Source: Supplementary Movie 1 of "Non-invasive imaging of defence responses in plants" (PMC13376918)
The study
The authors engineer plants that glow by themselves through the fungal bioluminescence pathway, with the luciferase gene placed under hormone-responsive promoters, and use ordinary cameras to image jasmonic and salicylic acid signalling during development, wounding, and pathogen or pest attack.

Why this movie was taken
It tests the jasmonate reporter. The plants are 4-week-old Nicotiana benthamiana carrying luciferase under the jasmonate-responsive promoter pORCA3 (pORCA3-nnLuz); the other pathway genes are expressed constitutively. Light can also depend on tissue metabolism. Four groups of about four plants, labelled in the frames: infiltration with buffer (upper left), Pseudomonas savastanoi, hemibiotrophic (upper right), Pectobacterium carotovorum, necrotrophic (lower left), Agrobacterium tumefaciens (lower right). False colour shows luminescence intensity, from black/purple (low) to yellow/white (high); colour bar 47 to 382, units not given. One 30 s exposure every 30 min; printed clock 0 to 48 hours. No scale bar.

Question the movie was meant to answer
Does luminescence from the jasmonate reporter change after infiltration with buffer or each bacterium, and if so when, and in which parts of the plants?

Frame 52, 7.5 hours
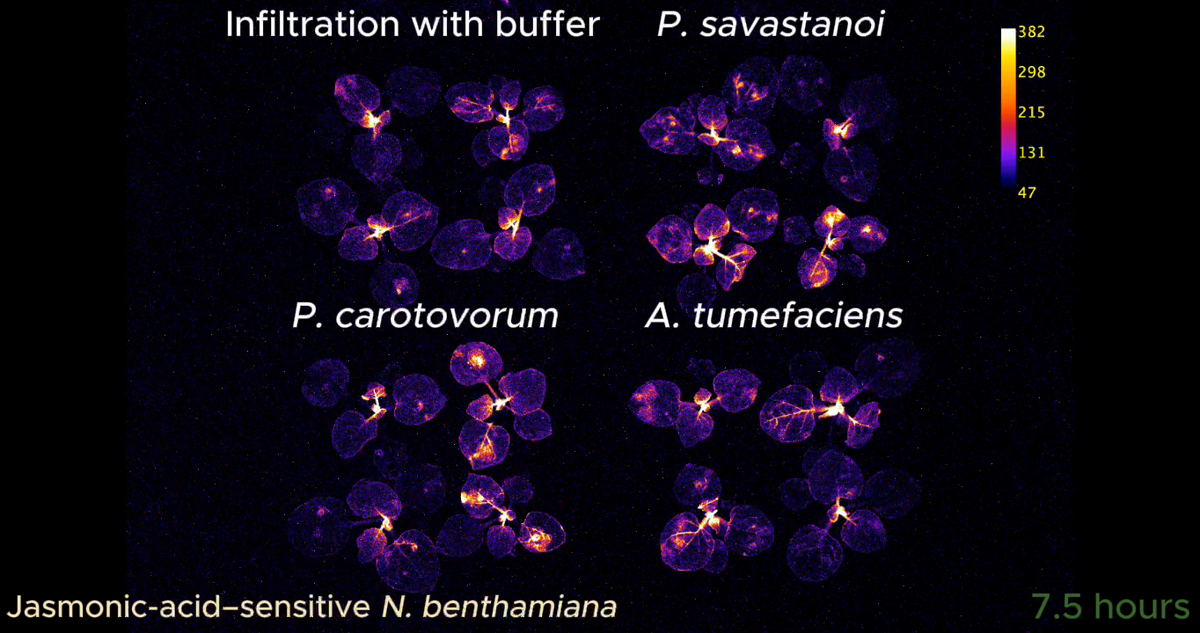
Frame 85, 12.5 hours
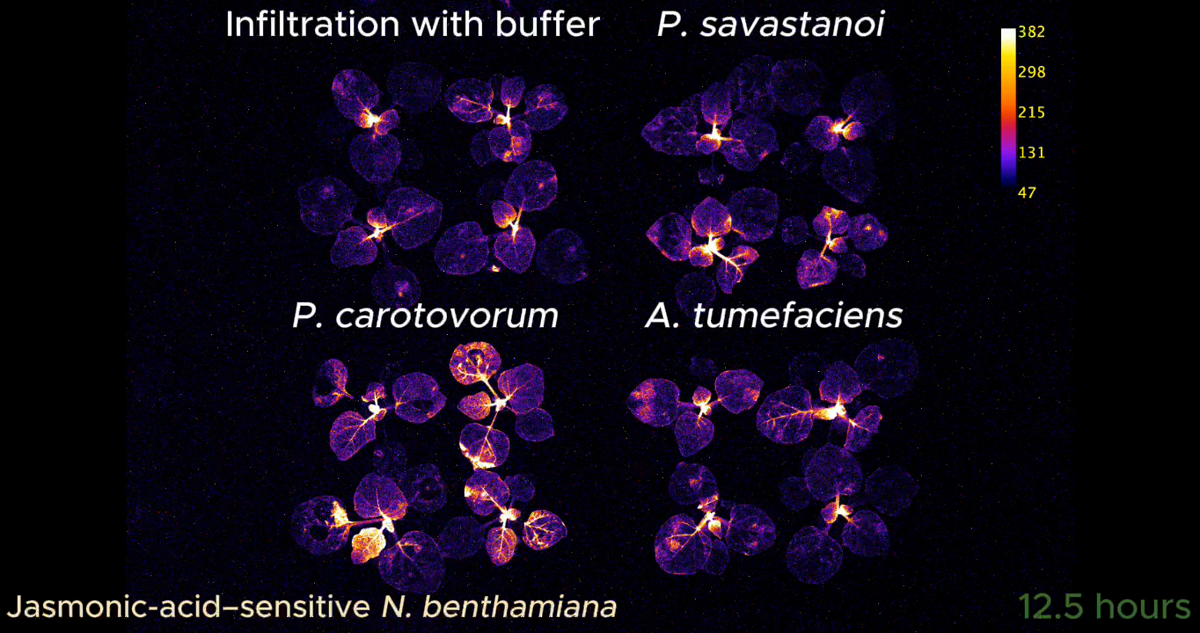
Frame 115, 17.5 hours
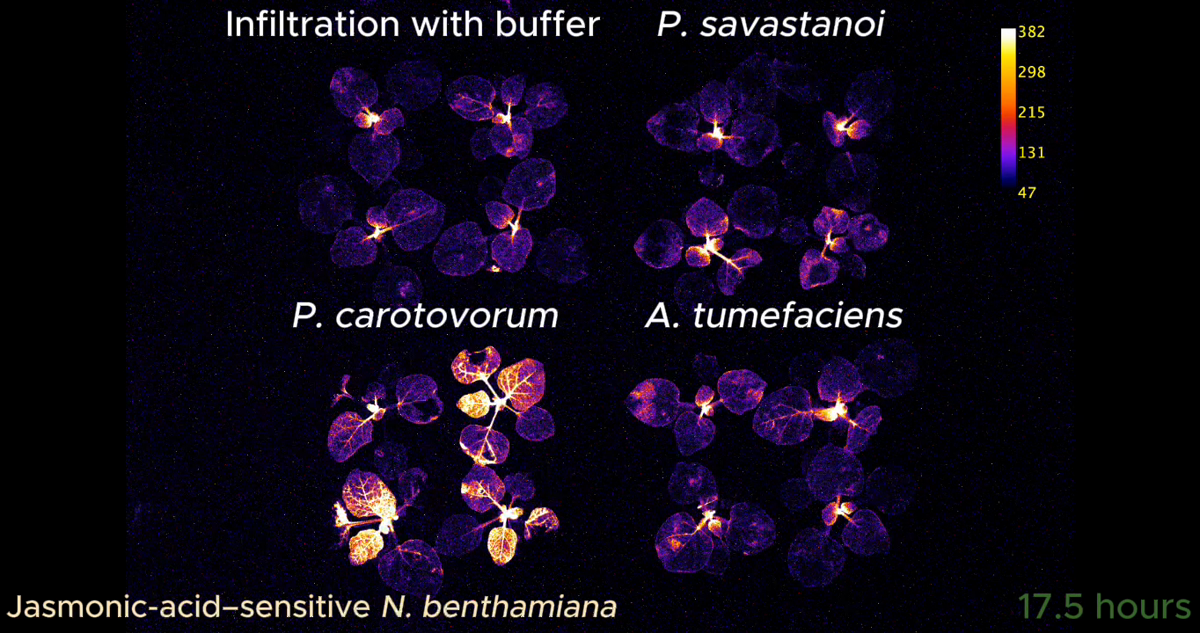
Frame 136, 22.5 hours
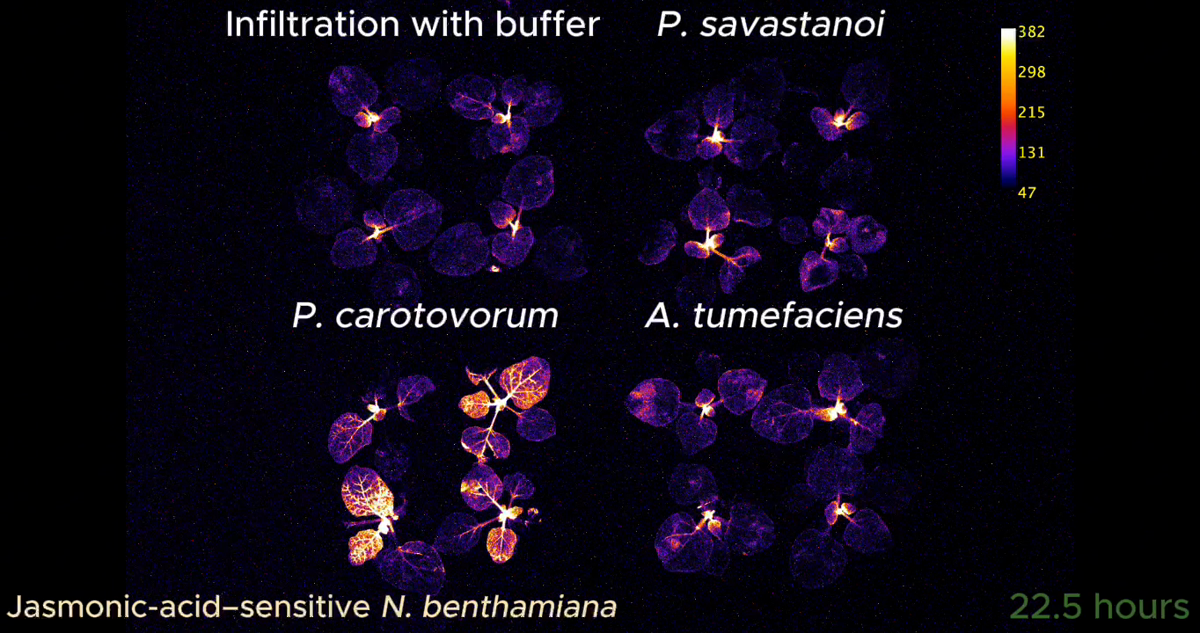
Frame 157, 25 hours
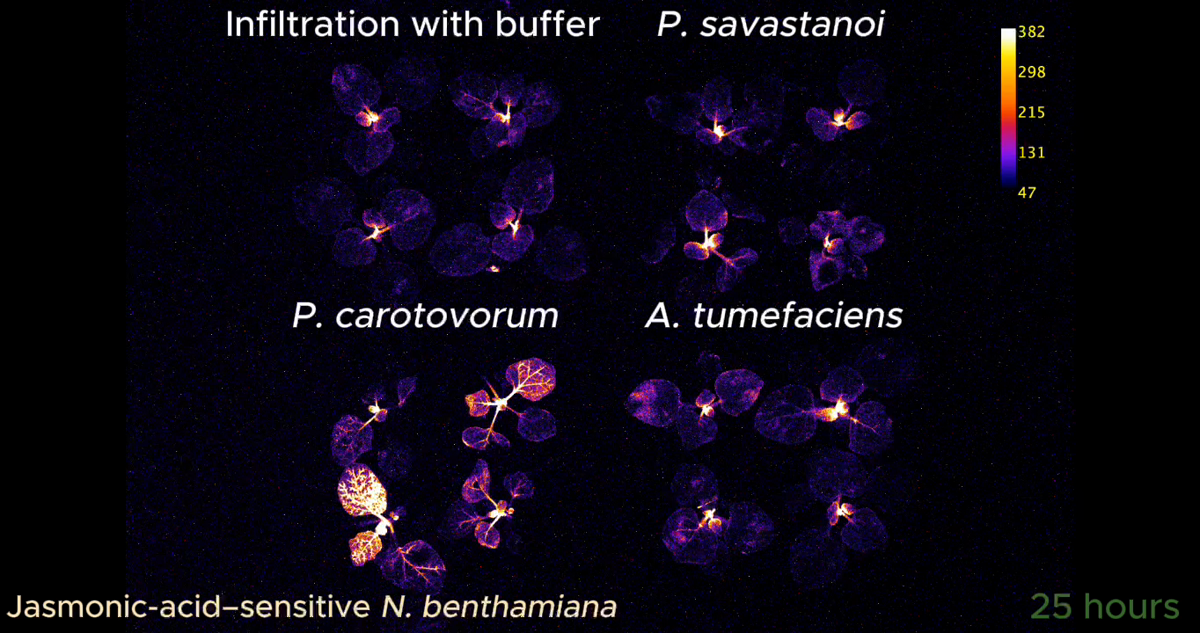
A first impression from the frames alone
A whole blade lights from its base within about one or two exposures. Frames show a glow held at the basal margin of this leaf from about frame 95 to 111. By frame 115 most of the blade and its veins are bright, with the base near the top of the scale and the tip weaker. With about three frames per exposure, the jump takes roughly one or two exposures. A rise driven only by a promoter normally builds gradually as luciferase accumulates (established). Inference: luciferase or a jasmonate response had already built up, and a second factor was then released across the blade. Candidates are substrate, oxygen, a hydraulic change, or fluid or bacteria entering through the xylem. The base-to-tip gradient favours delivery through the petiole. The long pause at the base followed by a blade-wide jump looks more like a threshold than steady diffusion.

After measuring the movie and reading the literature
Some leaves of infected plants brighten within an hour
In glowing plants infected with a soft-rot bacterium, 5 of 13 measured leaves, on 3 of 4 plants, stayed fairly dim for hours and then became three to nine times brighter within one hour; what sets off the jump was not tested.

No test of cause was possible: nobody measured luciferase, bacteria or xylem flow in these leaves, and images are 30 min apart. What can be counted is the jump itself. Of 13 leaf areas measured in the Pectobacterium group, 5, on 3 of 4 plants, became 3-9 times brighter within an hour; 8 did not. Automatic tiles found such rises in 26 of 163 lit areas there, and in none of 497 in the buffer, P. savastanoi and Agrobacterium groups.

The flagged leaf was not infiltrated. Its base and midrib glowed steadily for hours (exposures 30-36). Between frames 109 and 112 the whole blade brightened, and by frame 115 the change was 73-97% complete. Base and right half were strongest and veins led towards the tip, but every region began in the same exposure. Leaf movement, clipping and splicing do not explain it.

Several results count against a neat story. Four of the five steps cluster near 13.5-14.5 h, so leaves are not independently timed. The flagged leaf's step followed collapse of an injected leaf, but this is 1 of 5; for the two others whose plants were viewed closely, injected leaves were still spread. A sister leaf did step again together with the flagged leaf.

The reader proposed ready-made luciferase awaiting a second factor. In constitutive plants, infected leaves brighten about 1.8-fold and 2.5-fold over roughly 3 h, so metabolism can contribute, contrary to the authors' reply to reviewers. Yet 0 of 9 constitutive leaves reached threefold in an hour. Those leaves begin bright, and the tile test in that movie fires in buffer plants too, so the control is not decisive. In the salicylate line vein light spreads gradually. I favour a trigger delivered through veins, at about 40%, against fast promoter induction (27%) and metabolic release (25%). Vascular models and xylem colonisation by a related bacterium make delivery plausible; neither was measured here.

The paper shows this leaf dim at 15 h and bright at 25 h and reports lit systemic veins at 12-14 h as likely induced systemic resistance. Supplementary Fig. 14, cited for this, shows the salicylate line. What remains new is the kinetics. Imaging every 1-2 min, with luciferase transcript, protein and bacterial counts before and after the step, would decide.

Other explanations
(1) Reporter induction alone with fast luciferase synthesis, about 27%. For: 5 of 13 jasmonate-line leaves against 0 of 9 constitutive leaves reach 3x in 1 h; final net light (about 300 or more) is well below constitutive leaves (about 1500-4000), so little new enzyme is needed. Against: mRNA then protein should lag and accelerate (established), but the first increment is the largest. Prior transcript would rescue it.
(2) Substrate, oxygen or metabolic release on pre-made luciferase, about 25%. For: constitutive infected leaves also brighten: net 2363 to 4221 over exposures 26-32 (about 1.8x), near the time of the jasmonate-line cluster, and 197 to 500 over exposures 46-52 in a moving leaf. Against: 0 of 9 as fast or large; but those leaves start bright on a coarser scale, so this is not decisive.
(3) Bacteria invading the blade itself: not separable from the main explanation; the flagged leaf collapses near frame 166.
(4) Shared room or lighting cue: about 4%; unaffected buffer, P. savastanoi and Agrobacterium tiles (0 of 497 together) speak against it, though only infected plants might respond.
(5) Display or movement artefact: about 4%.

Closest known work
Nearest: PMC13376918 (source, opened): same leaf, same endpoints, lit systemic veins at 12-14 h. Left as new: only the kinetics (pause then 3-9x within 1 h in 5 of 13 leaves) and the base and half-blade pattern in one leaf. 
PMC12054841 (opened, passages): modelled xylem pressure and elicitor flow to distant leaves within seconds to hundreds of seconds after acute wounds; no rot, no jasmonate reporter. 
PMC10487725 (opened, passages): P. atrosepticum colonises tobacco xylem, and jasmonates with ethylene promote symptomatic infection; other species, no live imaging. 
PMC7164954 (opened, passages): fungal-pathway reporters follow expression over hours, luciferase stability uncharacterised. 
PMC10927554 (queried for wound and jasmonate terms: no match). 
Not opened, search openings only: PMC4705309 (Dickeya in N. benthamiana), PMC10828190 and PMC5601289 (xylem-borne elicitors and electrical signals).

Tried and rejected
Gain change or splice and leaf reorientation: rejected. Travelling front: not resolved at 30 min; the salicylate movie, about 15 min per exposure by its clock (caption says 30 min), does show gradual vein spread. Leaf-by-leaf staggering: my first draft claimed it; withdrawn, since 4 of 5 steps cluster at exposures 27-29. Collapse of an injected leaf as trigger: only 1 of 5 steps follows one. My first boxes for the upper-right plant were misplaced and understated its steps; corrected in a check. In Movie 2 the tile test gave buffer 14/239, P. savastanoi 29/276, P. carotovorum 3/192, Agrobacterium 1/175: it cannot be used to show that the constitutive line lacks fast changes, and I did not resolve whether those hits are movement or real. Late Movie 1 'jumps' after exposure 53 are collapsing leaves crossing boxes.

